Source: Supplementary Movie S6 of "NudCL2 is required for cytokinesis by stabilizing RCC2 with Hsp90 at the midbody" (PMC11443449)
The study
The authors use CRISPR/Cas9 to knock out NudCL2, a co-chaperone of Hsp90, in cultured human cells, and film and stain the cells to test whether the protein has a role in cell division.

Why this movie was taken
It belongs to a set (Movies S1-S6) comparing wild-type HEK-293 cells with two NudCL2 knockout lines, KO-1 and KO-2. The file has no individual caption; from its order in the set it is probably a knockout cell, likely KO-2, but this is not certain. Grey is transmitted light (differential interference contrast); blue is DNA, most likely the live dye Hoechst 33342 named in the methods. Single panel, 40x objective, z-sections taken every 5 min, 38 frames. The clock, where printed, is in hours:min; the last frame reads 03:00 and the first shows no clock. For this set, 00:00 is the first frame in which separating sister chromatids are seen. No scale bar is visible in the two frames checked.

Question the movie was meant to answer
How does division proceed in a cell of this line, compared with control cells?

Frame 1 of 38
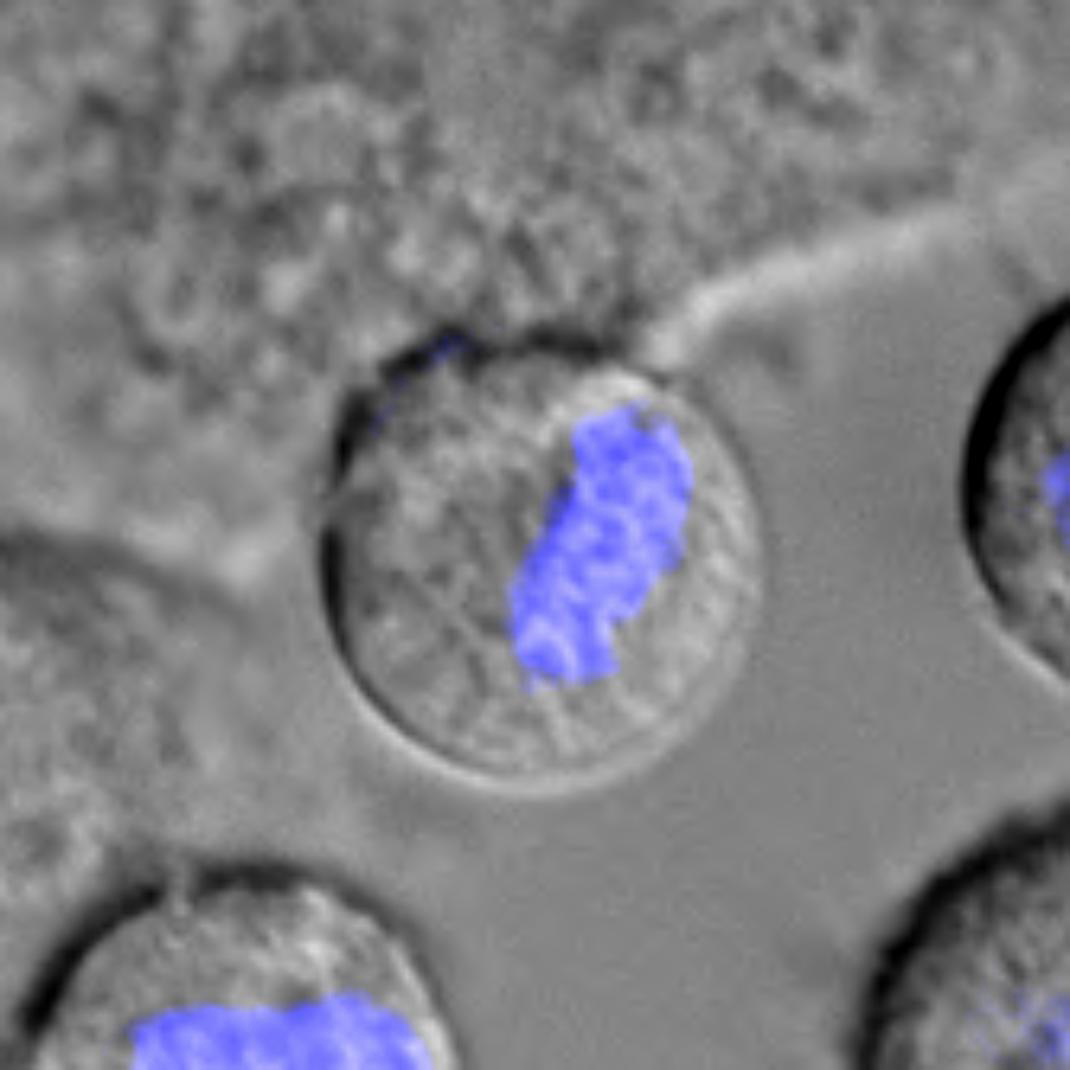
The subject is a human HEK-293 cell, probably from a NudCL2 knockout line, on the point of dividing. In mitosis, spindle microtubules attach to the kinetochores of paired sister chromatids and pull them toward opposite poles, while cohesin holds each pair together. Once every pair is properly attached, the checkpoint releases APC/C, separase cuts cohesin and the sisters part. An actomyosin ring then pinches the cell in two, leaving an intercellular bridge with a midbody that must later be cut. NudCL2 helps Hsp90 stabilise client proteins; other work names the dynein regulator LIS1 as one. Losing it could therefore disturb any of these steps, and the film tests which ones still run.

The cell is now in metaphase: it has rounded up, and its Hoechst-stained chromosomes form one compact band with no sister separation or furrow. Counting back from the final clock puts this about 5 min before the first visible separation, so the checkpoint may already be satisfied. The plate lies nearer one side of the cell, which suggests an off-centre spindle, though the spindle itself is unlabelled. Its thickness and uneven edge could reflect tilt or imperfect alignment. No chromosome clearly lies away from it, so congression looks largely complete.

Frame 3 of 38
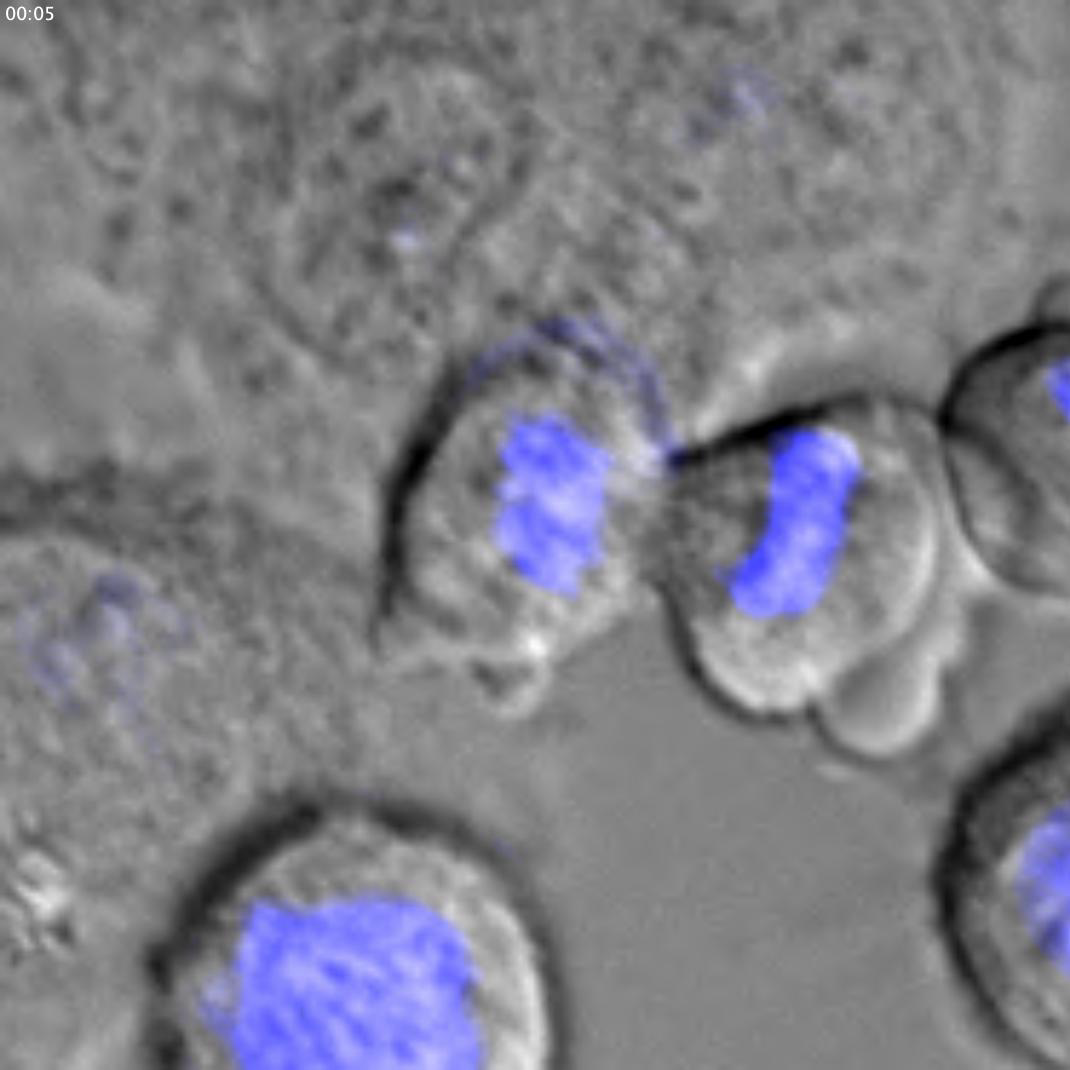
The cell has passed through anaphase and is now well into cytokinesis. Within one 5-min step the single plate became two well-parted chromosome sets, so separase has almost certainly cut cohesin and the spindle pulled the sisters apart. The sets moved only slightly farther apart over the next step, while a furrow cut deeply between them. The central spindle and RhoA probably placed the actomyosin ring there, although neither is labelled. A narrow neck still joins the daughters.

Large blebs bulge from the far side of one daughter, and a smaller one from its sister. In other dividing cells, such blebs form where the polar cortex yields to pressure raised by furrow contraction, and they help release it.

The daughters look similar in size, so the off-centre plate did not cause a clearly unequal division. No lagging chromosome or DNA bridge is evident, though thin strands could escape detection. Segregation and furrowing therefore run in this cell; abscission remains untested.

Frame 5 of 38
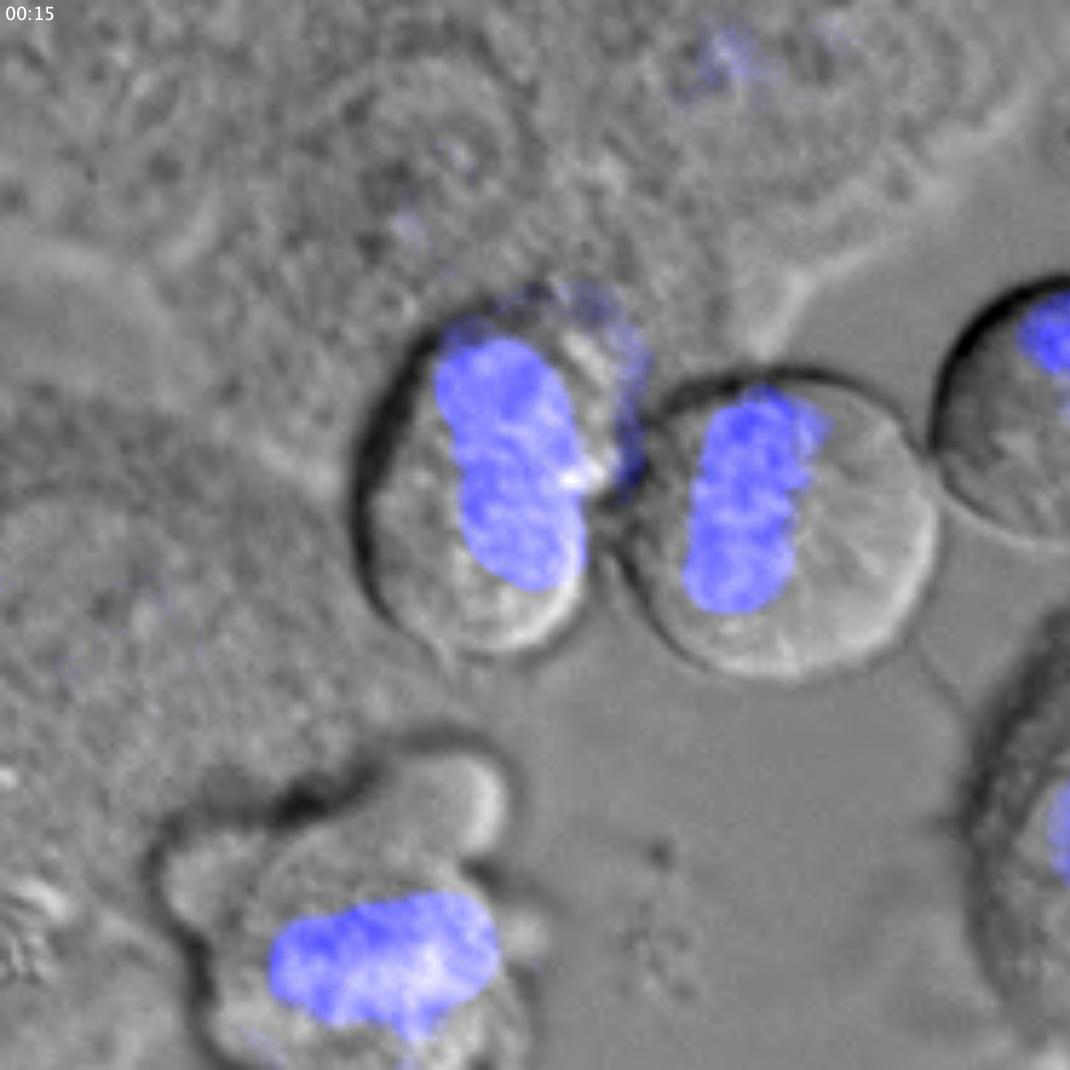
The daughters are moving from furrowing into telophase, and their cortex has calmed. The large blebs were already gone by 00:10, and both cells are now smooth and rounded with only a narrow neck between them. Pressure has probably fallen as ring contraction ends, letting actomyosin rebuild under the bleb membranes and pull them in.

The chromatin sets have grown broader and longer without moving farther apart, so spindle elongation has probably ended. The left-hand daughter's set has also smoothed, while its sister keeps a ragged side facing away from the neck. Early decondensation and nuclear envelope reassembly would explain this, though neither is labelled and tilt may contribute.

Faint Hoechst signal reaches the neck, but it follows one daughter's edge rather than linking the two sets, so it does not establish a chromatin bridge.

A neighbouring mitotic cell has probably entered anaphase too: chromosome arms trailed from its plate at 00:10, and its cortex now blebs. Its other set would lie outside the field.

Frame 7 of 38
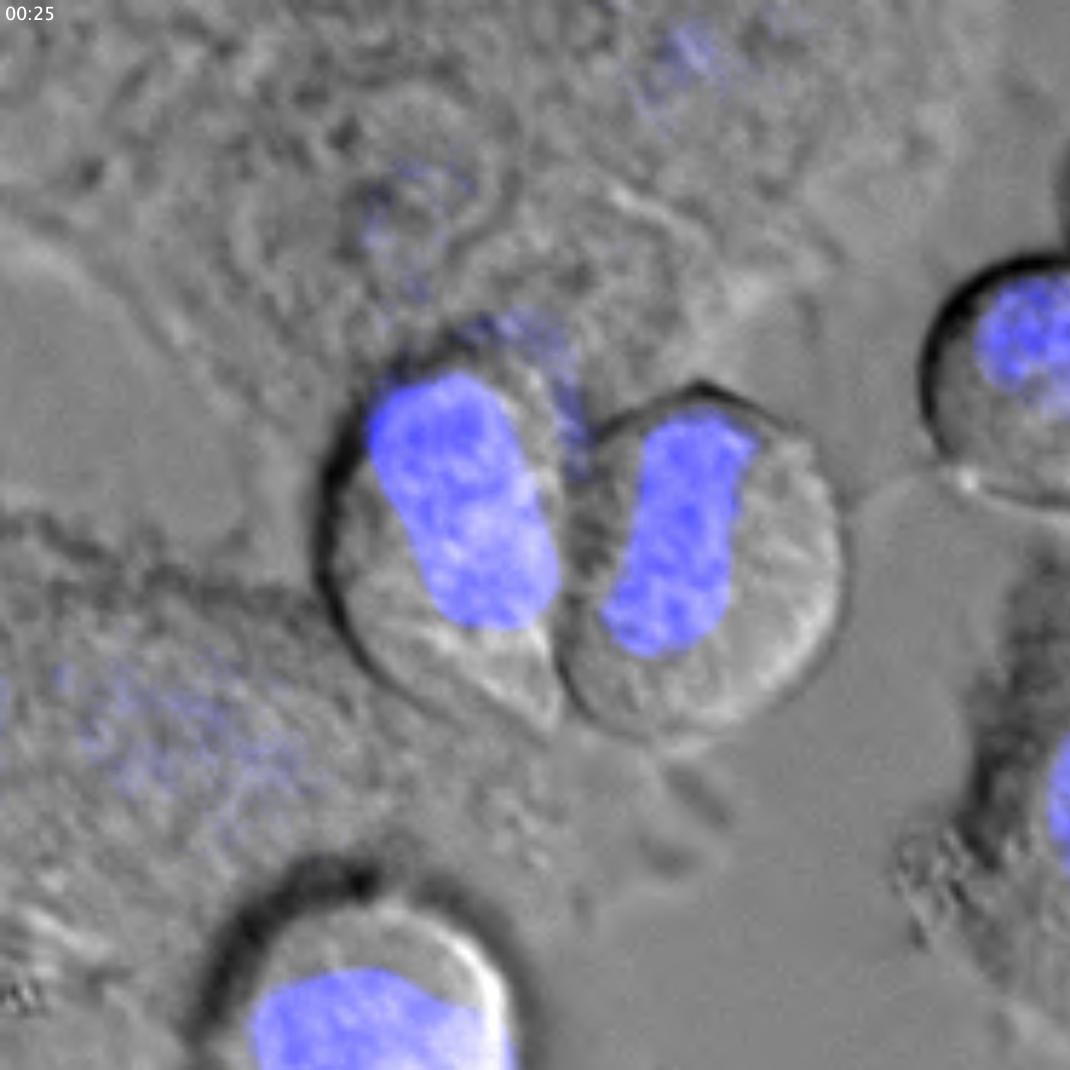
The daughters have switched from pulling apart to pressing together. By 00:20 the notch beside their neck had closed into a straight border, and by 00:25 they flatten against each other along much of their facing sides. Falling cortical tension as mitotic rounding ends, together with cadherin adhesion, probably drives this, though neither is labelled. The left daughter now draws out a pointed corner beside the contact, and its sister has become slightly angular, so respreading may be starting. The bridge is hidden within the contact; its disappearance is not evidence of abscission.

The chromatin sets have come somewhat closer as the cells meet, which fits an end to spindle elongation. Both remain elongated, and the left set is broader, through faster decondensation or a different tilt. The faint Hoechst arc persists along the left daughter's edge to the contact, still without visibly joining the sets.

The blebbing neighbour had largely smoothed by 00:20 and is rounded now, repeating the transient blebbing seen here.

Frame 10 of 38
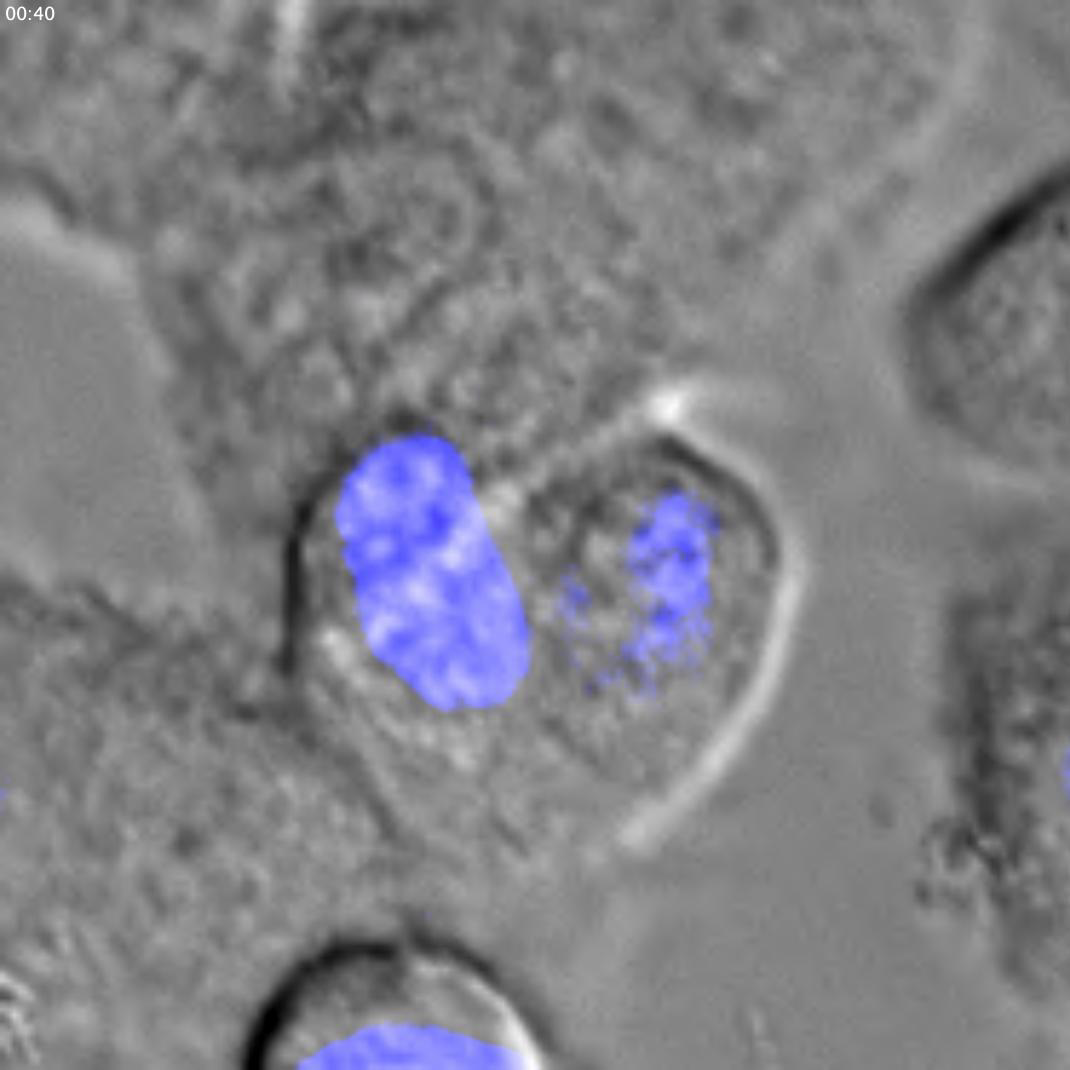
The boundary between the daughters is disappearing as they leave mitosis. At 00:30 a sharp border still divides them; by 00:35 its contrast has fallen to less than half, and by 00:40 to about a quarter, so no continuous border can be followed. This fits a cleavage furrow that is regressing and letting the two cytoplasms merge, as expected if the bridge was not stabilised. But a thin border between flattened or obliquely overlapping cells could also be lost in transmitted light, and membranes are unlabelled. A fine line still runs obliquely across the left daughter toward the right one's upper corner; it may be an edge of the cells above.

Both daughters also flatten and respread. The right one pushes its lower flank outward into a thin, straight-edged sheet, probably as falling Cdk1 activity lets adhesions and Rac-driven actin return. A rounded neighbour on the free side, which had blebbed at 00:00, flattens too, so mitotic exit and spreading proceed in more than one cell of this line.

The right daughter's chromatin fades into patches around a rounder area, consistent with decondensation in an expanding nucleus, while its sister's stays bright and lumpy. Different heights could also explain this; weak Hoechst signal faded across the field, and the arc beside the left daughter vanished with it, so its loss does not show a bridge resolving.

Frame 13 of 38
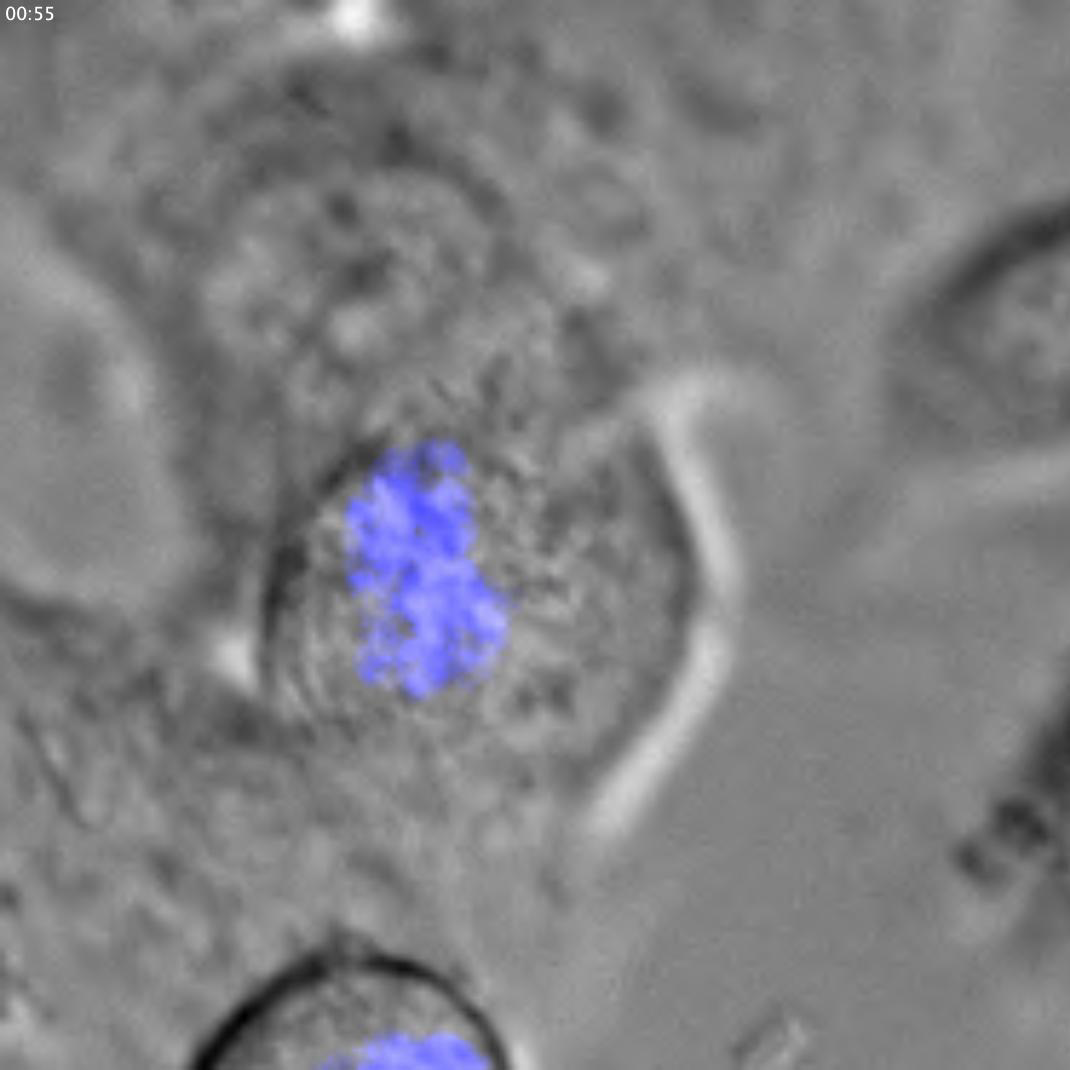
The two daughters now look like one rounded body. From 00:45 to 00:55 a single outer margin runs round both chromatin sets, granular cytoplasm fills the space between them, and no border like that of 00:30 returns. Furrow regression into one cell with two chromatin masses is now the likelier reading, although flattened cells could still hide a thin boundary or bridge.

Chromatin probably loosens in both masses. The right one's Hoechst signal dwindles to specks by 00:50 and is gone by 00:55; the left one was still nearly solid at 00:50, then became narrower and patchy. The interphase neighbour above, whose rounded nucleus shows in transmitted light, also has no visible Hoechst, so decondensed DNA apparently falls below the display threshold. Bleaching or focus could add to the loss, because the mitotic neighbour's signal has become ragged too. A faint patch between the sets touches the left one at 00:50, then is no longer distinct; it may be the right nucleus's near rim or stray chromatin, and no continuous chromatin bridge is visible.

The right side extended a pointed edge at 00:45 but then drew it back, so spreading is not steady. The lower mitotic neighbour remains domed.

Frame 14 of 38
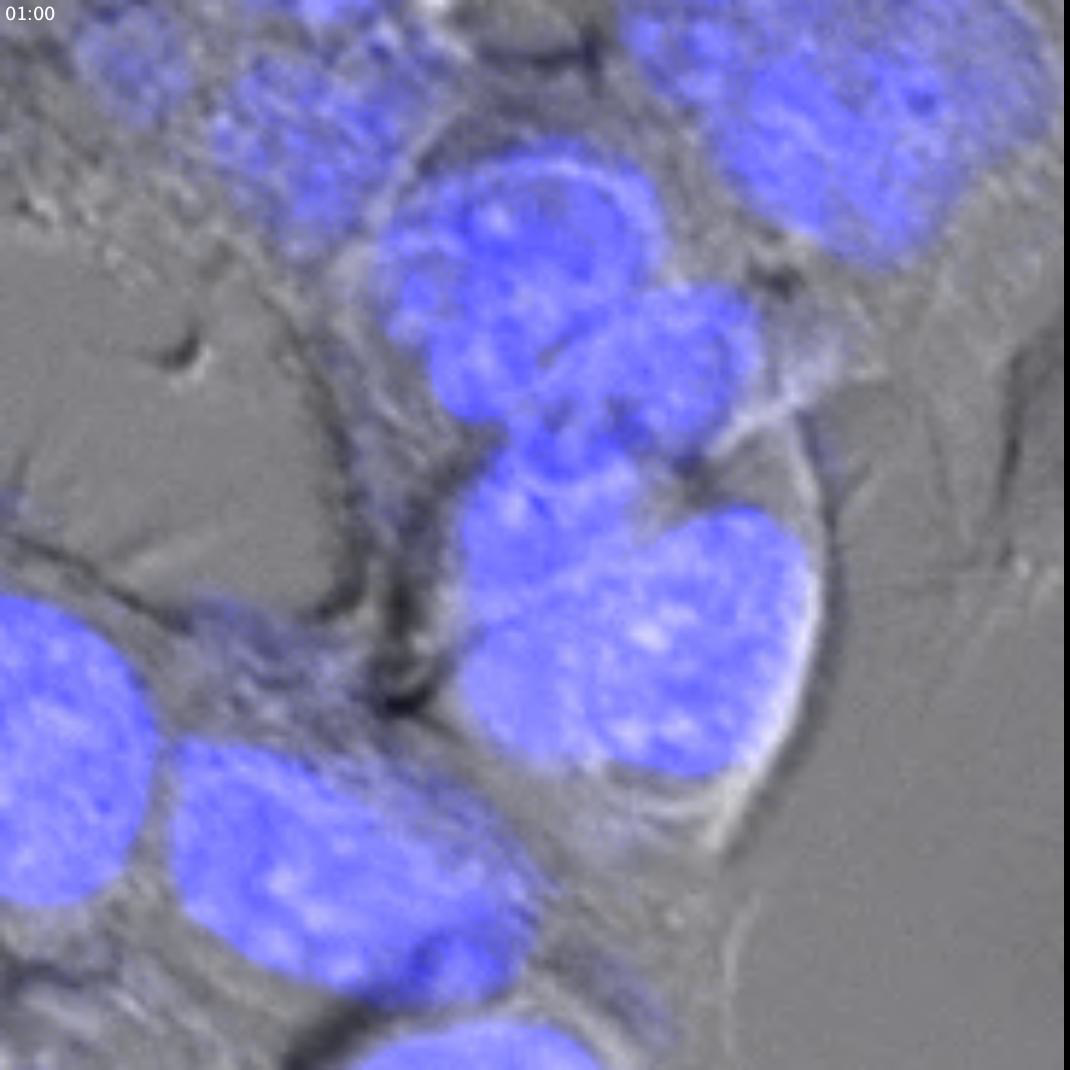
The dividing pair now shows two re-formed nuclei lying against each other within what had been their common outline. The scene lines up with the previous frame once the field shift is allowed for. The round upper nucleus and the narrow one below it then fall on interphase cells that already lay above the daughters. The large lobed mass fills the daughters' outline and covers the earlier left chromatin set. Within it, Hoechst separates an elongated nucleus on the left from a rounder one on the right that partly overlaps it. Two nuclei so close fit a binucleate cell after furrow regression, but also two flat daughters overlapping. A fine line crosses the mass; it could be a remaining border, or the edge of a cell above.

This step cannot be read as five minutes of biology. Hoechst appears at once in every interphase nucleus while focus and field shift, so display and focal plane have changed, and perhaps more time has passed than the clock says. The full nuclei confirm that decondensed DNA had been falling below the display threshold, so an earlier loss of signal in one daughter is weak evidence that it decondensed sooner. No midbody can be picked out.

